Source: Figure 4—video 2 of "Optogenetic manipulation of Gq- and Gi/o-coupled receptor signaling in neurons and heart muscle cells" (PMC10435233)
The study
The authors express light-activated animal rhodopsins that couple to G proteins (Gq or Gi/o) in zebrafish hindbrain neurons or heart muscle cells, and test what light stimulation does to swimming or heartbeat.

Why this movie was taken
It is an example recording for one Gi/o-coupled rhodopsin, pufferfish TMT opsin (PufTMT, the label in the frame), expressed in cardiomyocytes with the Gal4-UAS system. A 4-day-old, melanophore-lacking transgenic larva is embedded in agarose. A patterned LED illuminates an area of 0.17 × 0.25 mm including the heart with 470 nm light for 1 s (0.5 mW/mm² in the main experiment); a blue circle marks the stimulation. Single greyscale panel from an infrared camera (67 fps); no fluorescent reporter is displayed, and the authors read heartbeats from brightness changes over the heart. The printed clock runs from about −2.0 s to +18.0 s; zero is presumably light onset. No scale bar.

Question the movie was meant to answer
Does light stimulation of PufTMT in cardiomyocytes change the heartbeat, and if so, how and when?

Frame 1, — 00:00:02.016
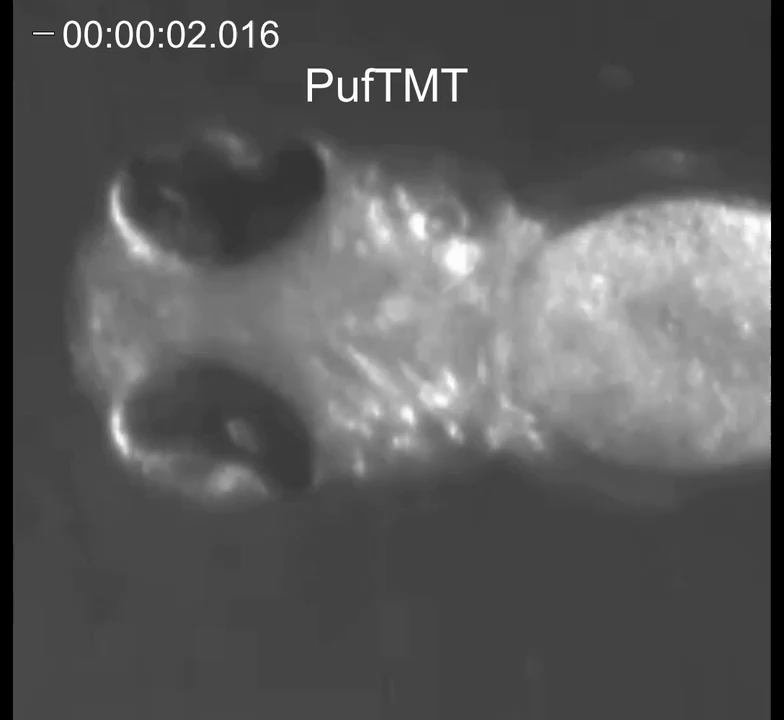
The system is the heart of a 4-day-old zebrafish larva, a two-chambered pump lying in the pericardial cavity between the gill region and the yolk. The larva seems to be seen from below: the pigmented eyes flank the head, and the large granular body behind the gill region is probably yolk. The retinal pigment remains although skin melanophores are missing, so infrared light reaches the heart region with little obstruction.

By this age, pacemaker cells in the sinoatrial ring at the venous inflow depolarise spontaneously (PMC8733579), and gap junctions carry each action potential through atrium and then ventricle, at about four beats a second in other larvae (PMC8771564). Vagal acetylcholine can slow this rhythm through Gi/o-coupled M2 receptors: Gβγ opens GIRK potassium channels and hyperpolarises the cells, while Gαi lowers cAMP. PufTMT in the cardiomyocytes should let light enter that pathway directly, bypassing the nerve. Slowing or arrest, and its delay and recovery, would reveal how strongly and for how long the G protein acts.

About 2 s before time zero, no stimulation circle is present, so the heart should be in its baseline state. Its chambers are not sharply outlined here, and one still frame cannot show beating; the rhythm must be read from brightness changes in the frames that follow.

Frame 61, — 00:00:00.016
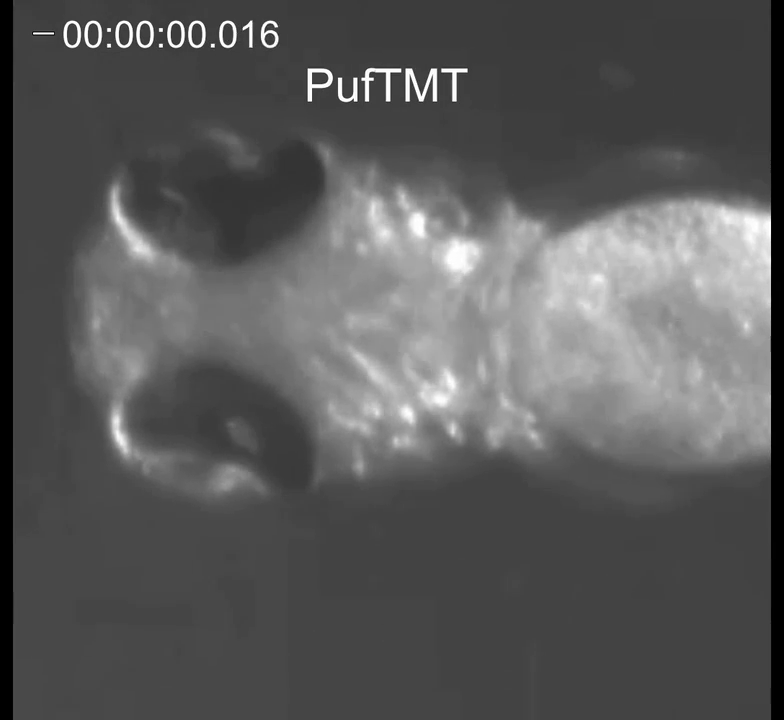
The heart is beating fast and regularly before stimulation, at about 4.3 beats per second (one beat every 0.23 s), so its pacemaker and conduction pathway are working while PufTMT is still unstimulated. That is close to the rate of about 4 Hz reported for other larvae (PMC8771564). In the midline between the gill regions, just ahead of the yolk, a pale patch brightens and fades with every beat, while the eyes and the bright gill-region structures beside it hold their positions. Local motion within a still body fits chambers filling and emptying rather than a twitch of the larva.

A second pale area, just behind the patch beside one gill cluster, brightens when the patch fades and fades when it brightens. Blood shifting between compartments that fill and empty in turn would produce this alternation, although the chambers are not outlined. The brightness probably changes as the heart wall thickens and moves and as blood enters and leaves, altering how much infrared light is scattered.

Infrared illumination should barely excite a blue-sensitive opsin, so this is probably the heart's own rhythm. No stimulation circle has appeared by −0.016 s, which makes this activity the reference for any light-induced slowing or arrest.

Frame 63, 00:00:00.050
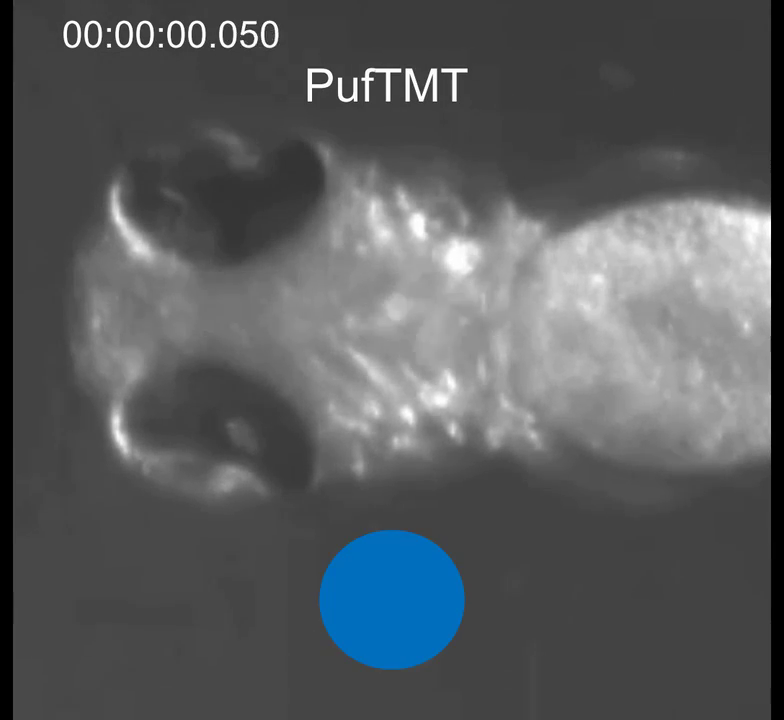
The 470 nm pulse has now begun, so PufTMT in the heart muscle cells should be absorbing light and changing to its active form. The circle marks that light is on; it lies beside the larva, so it does not show the illuminated area, which includes the heart.

The heart is still moving across light onset. In the 66 ms between these views, the midline tissue between the gill regions changes from streaky to a rounder pale patch with a small bright spot ahead of it, while the eyes and neighbouring gill structures stay still. This is probably part of a beat already under way.

The opsin itself should respond within milliseconds, but Gi/o activation, Gβγ release and GIRK opening typically take hundreds of milliseconds in other cells, and lowering cAMP takes longer. At most 50 ms of light is therefore probably too little to stop the heart, and this single change cannot reveal any altered rhythm.

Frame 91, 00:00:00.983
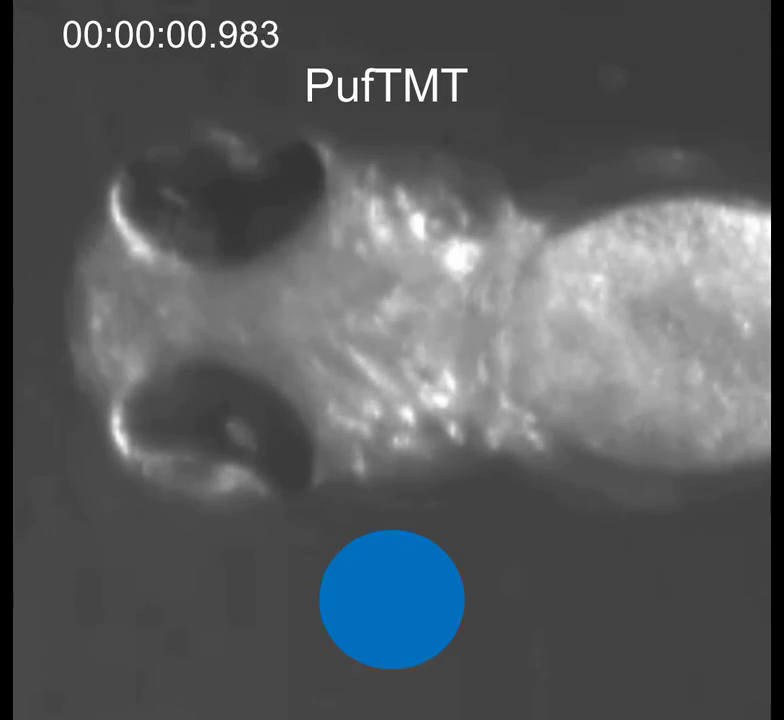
The heart stops during the light pulse itself: its last contraction comes about 0.6 s after light onset, and it then rests. The midline patch between the gill regions brightens around 0.05, 0.3 and 0.5 s, at intervals near the 0.23 s of the baseline, and fades after each. After the fall at about 0.65 s, the patch only refills steadily and slowly through 0.98 s, without another contraction, while the eyes, gill structures and yolk stay in place. The change between 0.78 and 0.98 s is therefore relaxation and passive filling rather than a beat.

Active opsin should appear within milliseconds of light onset, so the delay of about two to three beats probably reflects the steps after it: Gi/o activation, release of Gβγ and opening of enough GIRK channels to hold the pacemaker below threshold. In mouse cardiomyocytes, another Gi-coupled opsin reaches its maximum block in about 0.8 s (PMC8721037), a similar delay. The rhythm shows no clear slowing before it stops, which fits a pacemaker pushed quickly below threshold.

The rest seen here lasts only about 0.35 s, a little longer than one baseline cycle, so it must continue to count as a lasting arrest.

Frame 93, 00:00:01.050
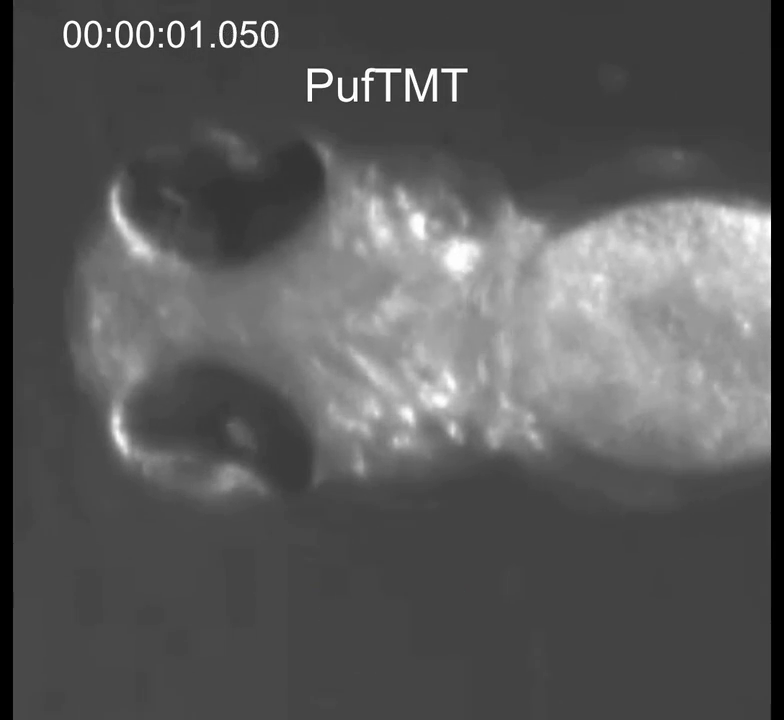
The light pulse has ended with the heart already at rest, and Gi/o signalling in the heart muscle cells need not stop with it. The stimulation circle is gone by 1.050 s, consistent with a 1 s exposure. TMT1 opsins, including the pufferfish one, are photoreversible and are classed as bistable (PMC4619619): the light-activated form keeps its retinal and light can convert it back. Active PufTMT therefore probably persists in the dark and keeps turning over G protein until it is shut off, perhaps by phosphorylation and arrestin binding. Each Gi/o protein already activated also signals until its α subunit hydrolyses GTP and recaptures Gβγ.

The midline patch between the gill regions brightens only slightly across these 67 ms, continuing the slow refilling that followed the last contraction, and the gill structures and yolk edge hold still. About 0.4 s has passed since that contraction, nearly two baseline cycles, so the heart has already missed a beat. This near-stillness is thus more than a normal pause between beats.

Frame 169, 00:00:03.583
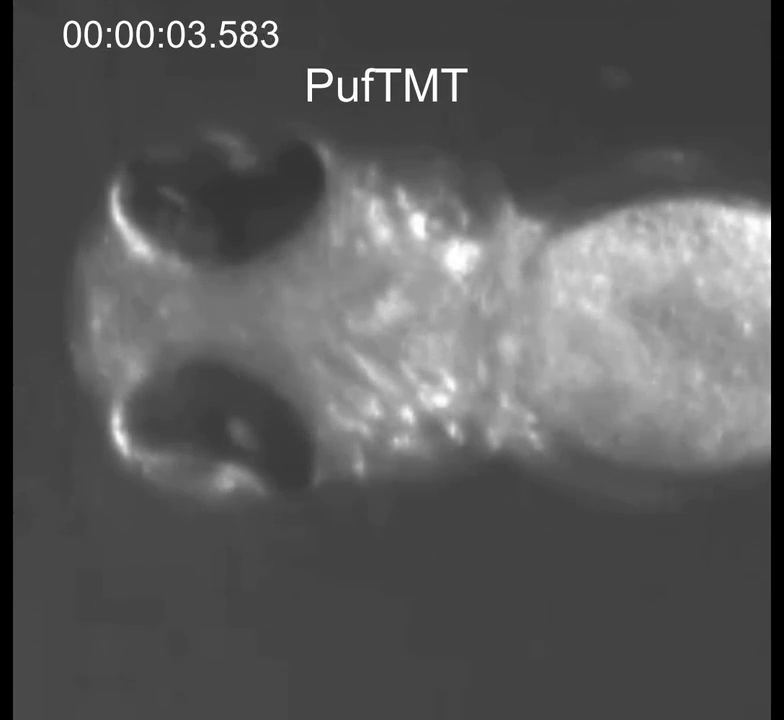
The heart stays arrested and its relaxed chambers slowly fill. No contraction occurs in these 2.5 s, in which about eleven beats would be expected at the baseline rate. The midline tissue between the gill regions no longer alternates between states. Instead, the pale patch brightens quickly at first, then ever more slowly after about 2 s, and a pale spot just ahead of the yolk grows rounder and clearer. Smooth brightening that levels off fits blood entering relaxed chambers, or their walls slackening, rather than contraction.

PufTMT probably keeps Gi/o active in the dark, with Gβγ holding GIRK channels open so that the pacemaker stays below threshold. The same study supports this route: after pertussis toxin, a PufTMT heart keeps beating through and after the same light, and after barium so does a heart expressing another Gi/o opsin, lamprey parapinopsin. The present frames cannot by themselves separate a silent pacemaker from failed conduction or contraction, but no compartment shows even a partial beat.

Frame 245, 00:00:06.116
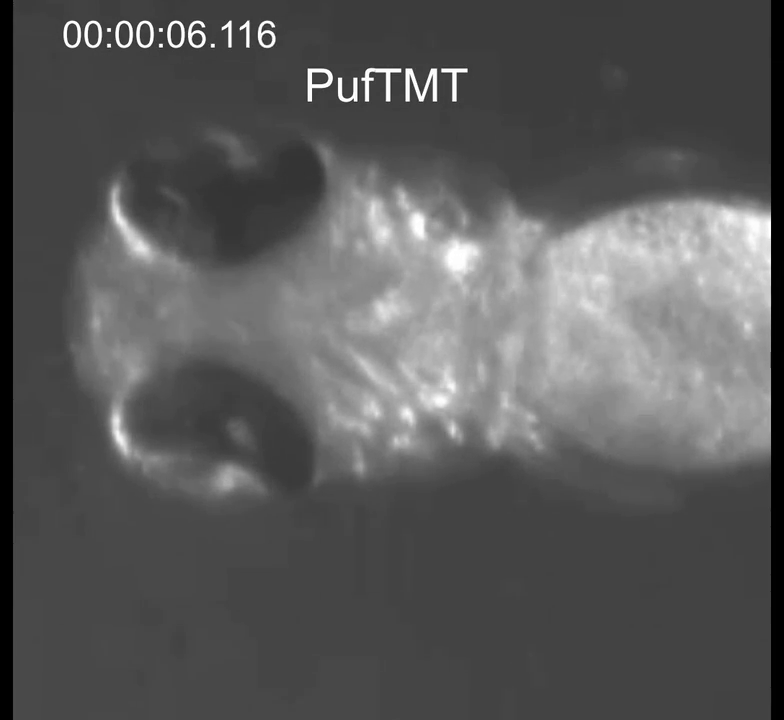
The heart remains arrested about 5 s after the light went off, so inhibition has now outlasted the 1 s pulse several-fold. The midline patch between the gill regions keeps nearly the same shape throughout, with none of the alternation seen before arrest; about eleven beats would have occurred here at the baseline rate.

The persistence fits active PufTMT still driving Gi/o in the dark and holding the pacemaker below threshold, although GIRK opening itself is not visible.

The relaxed tissue still changes slowly. The midline patch gains a little more brightness. The round pale spot just ahead of the yolk acquires a small bright point by about 4.4 s, which is gone by about 5.8 s, while the spot itself broadens into a wedge without shrinking. This is too slow for a beat. Blood cells may be gathering and shifting near the venous inflow, or the slack wall may be sagging; both fit chambers that fill without being emptied. At this age, oxygen diffusing through the skin normally lets larvae tolerate such a pause in circulation.

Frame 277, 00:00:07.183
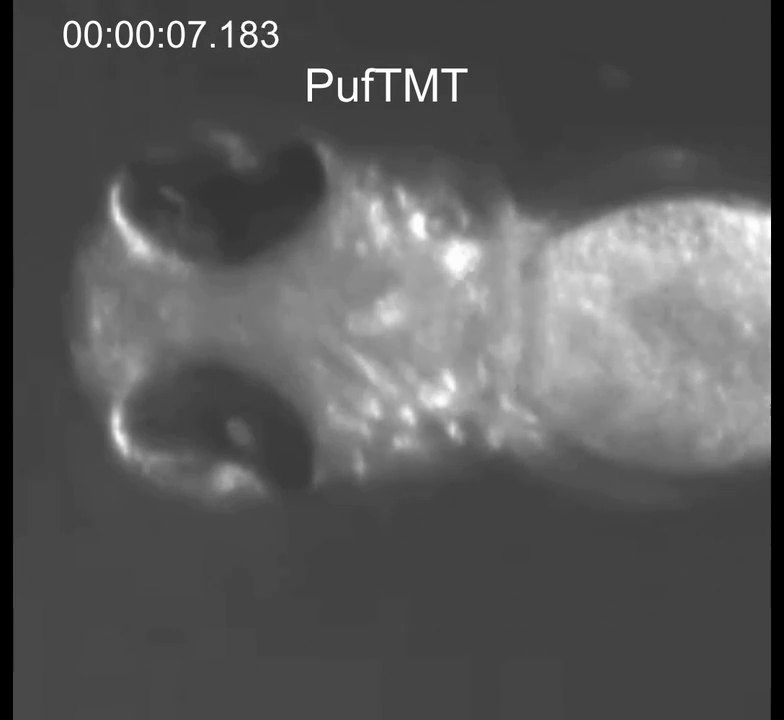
The heart probably makes its first contraction since the arrest at the end of this interval, about 6 s after the light went off. Until 7.050 s it stays quiescent: the midline patch between the gill regions and the small pale spot just ahead of the yolk barely change. Within the next 133 ms, that spot blends into a smooth band along the yolk border and the tissue ahead of it loses its mottled texture, while the eyes and yolk outline stay in place. A change this abrupt and local fits a chamber wall moving and blood shifting better than the slow drift seen earlier.

If so, Gi/o drive has probably weakened enough, through PufTMT shut-off and Gα GTP hydrolysis, for some GIRK channels to close and a pacemaker cell to reach threshold. One altered view cannot distinguish a lone escape beat from a returning rhythm, and a compression refresh could exaggerate it. Repeated cycles would confirm recovery.

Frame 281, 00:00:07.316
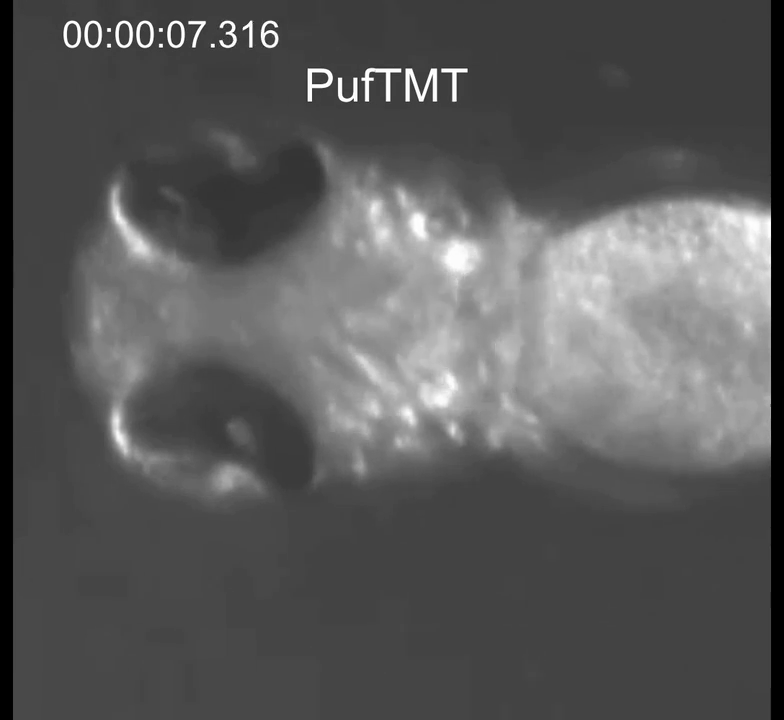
The heart has contracted, and the wave appears to have travelled forward through it, which strengthens the case for a real beat over a compression effect. The earlier change near the yolk border, on the venous inflow side, is now followed by one farther forward: the midline patch between the gill regions, steady throughout the arrest, loses most of its brightness by 7.250 s and stays faint at 7.316 s. Meanwhile, a diffuse pale area forms just behind it, beside one gill cluster, while the eyes and gill structures hold still.

This order fits the atrium contracting first and the ventricle following after the usual conduction delay, with blood leaving one compartment and the walls shifting, though the chambers cannot be outlined here. If so, a pacemaker near the inflow has fired and gap-junction conduction still works, so the arrest was probably a silenced pacemaker rather than lasting damage or permanent block. A second cycle is still needed to show that rhythm has returned.

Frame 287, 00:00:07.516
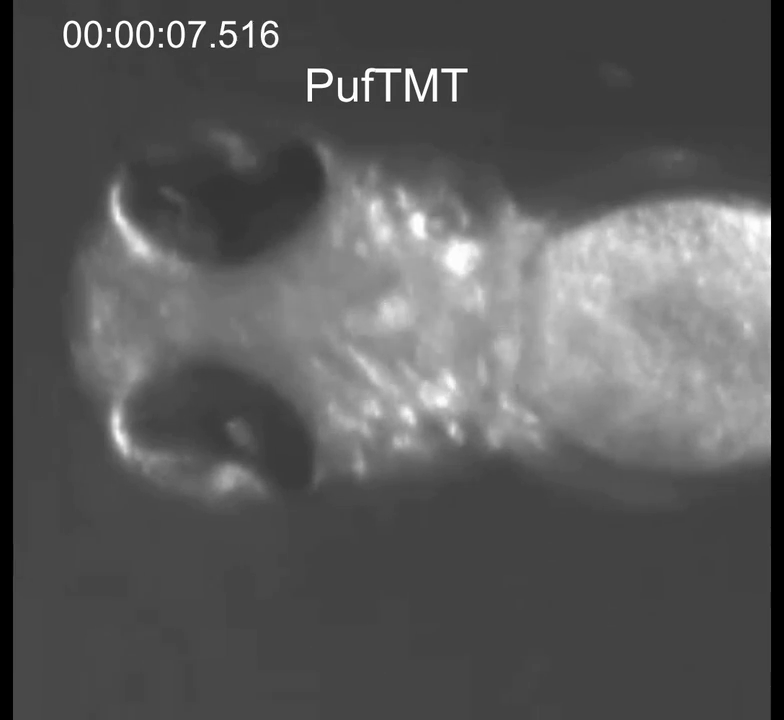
The heart relaxes, refills and then starts its next beat, so the muscle has gone through a whole cycle rather than staying contracted. The midline patch between the gill regions, nearly lost by 7.316 s, returns as a faint spot at 7.383 s, then widens and brightens through 7.516 s, while gill structures and yolk hold still. The patch was lost mostly within about 67 ms but takes some 200 ms to recover, which fits fast contraction followed by slower relaxation. Underneath, cardiomyocytes are probably repolarising and pumping calcium back into stores while blood re-enters the ventricle.

By 7.516 s the diffuse pale area beside one gill cluster fades abruptly and a small patch appears next to the opposite cluster. The same pair of changes came just before the patch was lost in the first beat, so this is probably the start of the next contraction, perhaps the atrium topping up the ventricle.

The pacemaker has thus fired again about a third of a second after its first discharge. That is longer than the 0.23 s baseline cycle, as expected if residual Gi/o drive still slows its depolarisation.

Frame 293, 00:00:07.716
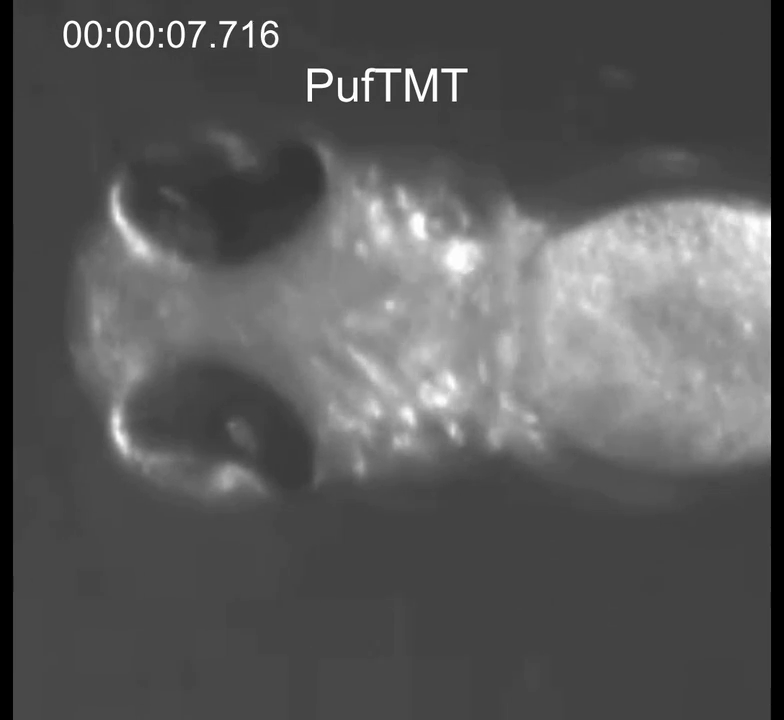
The heart contracts a second time and begins to recover from it, so its pacemaker is firing repeatedly rather than giving one escape beat. The refilled midline patch between the gill regions dims by 7.583 s and shrinks to a small spot by 7.716 s. The small patch beside one gill cluster fades too, while the diffuse pale area beside the opposite cluster returns, much as in the first beat. Gill structures and yolk hold still.

The patch's two losses are about 0.33 s apart, equivalent to three beats per second, against 4.3 before the light. There was no long pause after the first beat, yet the heart is beating more slowly than at baseline.

The abrupt return fits a threshold: as Gi/o drive declines and GIRK channels close, depolarising pacemaker currents outweigh the remaining potassium current. The longer cycle suggests that some inhibition is left, because a residual GIRK current or lowered cAMP would flatten the pacemaker's climb to threshold. Two cycles cannot establish that the rhythm is stable.

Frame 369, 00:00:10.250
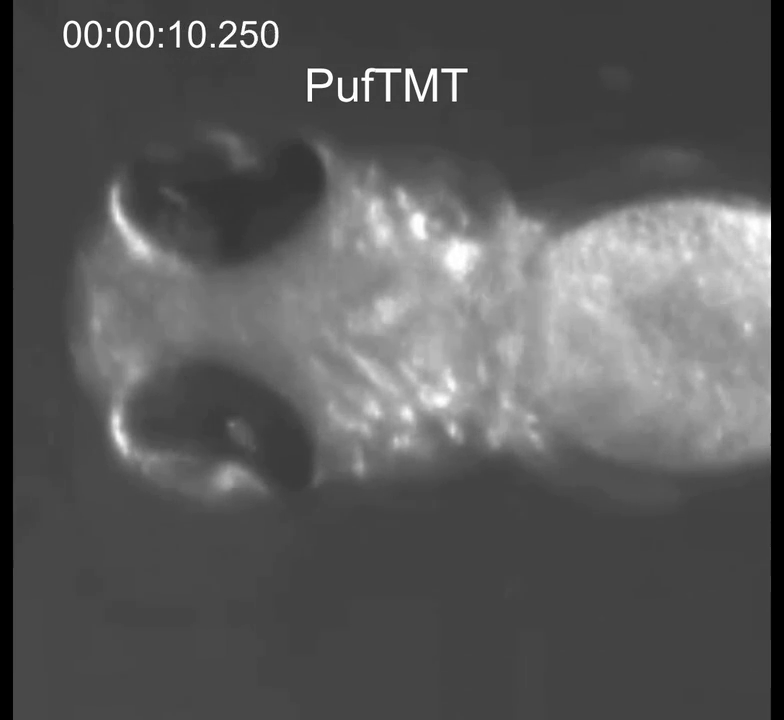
The heart beats twice more, ever more slowly, and then falls silent again, so its first return was a short bout of four beats rather than recovery. The midline patch between the gill regions brightens and is lost at about 7.98 and 8.45 s. Successive losses in the bout are about 0.33, 0.40 and 0.47 s apart. From 8.5 s the patch only brightens slowly and smoothly through 10.25 s, as it did after light onset, and the pale area behind it stops alternating, while gill structures and yolk stay put. The heart therefore rests for at least 1.75 s.

Lengthening intervals before the stop fit a pacemaker working close to threshold: each climb takes longer until one fails. Residual Gi/o activity probably keeps some GIRK channels open, so that a small change in net current decides whether the cell fires. The circulation restored by the first beats, or calcium and sodium handled during them, could also shift that balance, but nothing here reports it.

The slow refilling repeats what the arrested heart did, which supports reading this brightening as passive filling of relaxed chambers.

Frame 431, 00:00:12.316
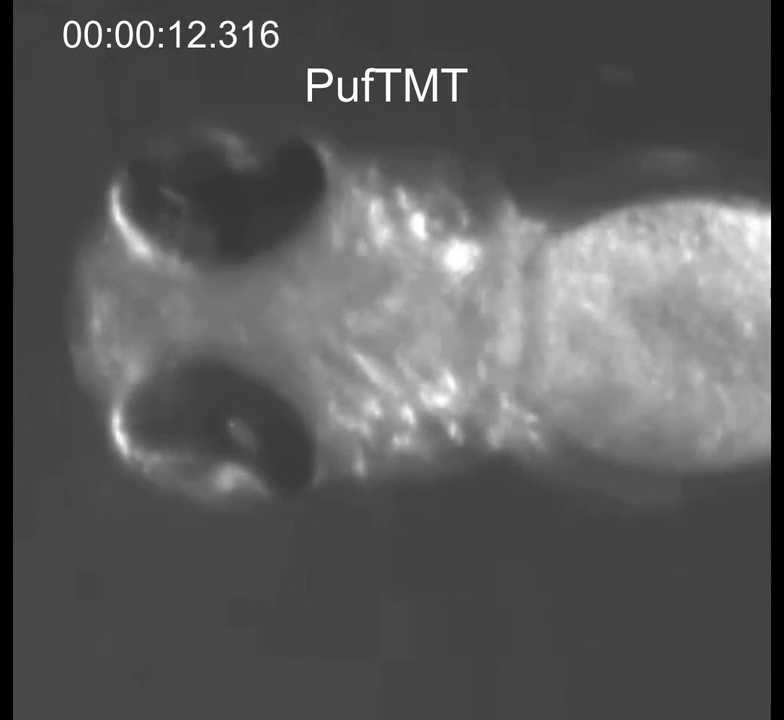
The heart stays silent until about 12.25 s and then contracts again, so its pacemaker is recovering in bouts rather than returning straight to a steady rhythm. This second rest has lasted about 3.8 s since the last beat at 8.45 s, shorter than the first arrest of about 6.5 s. During it, the midline patch between the gill regions and the spot just ahead of the yolk change only slowly, with no alternation between compartments. Between 12.250 and 12.316 s the midline patch is nearly lost, the pale spots merge into a band along the yolk border, and a darker gap opens ahead of it.

This first beat after the rest moves more tissue at once near the yolk than the beats of the earlier bout, probably because the chambers had filled for longer.

Residual Gi/o activity may be holding the pacemaker near threshold: with some GIRK channels still open, small shifts in membrane current could decide whether it fires. Declining drive would make each silent period shorter. Whether this beat starts another run is not yet visible.

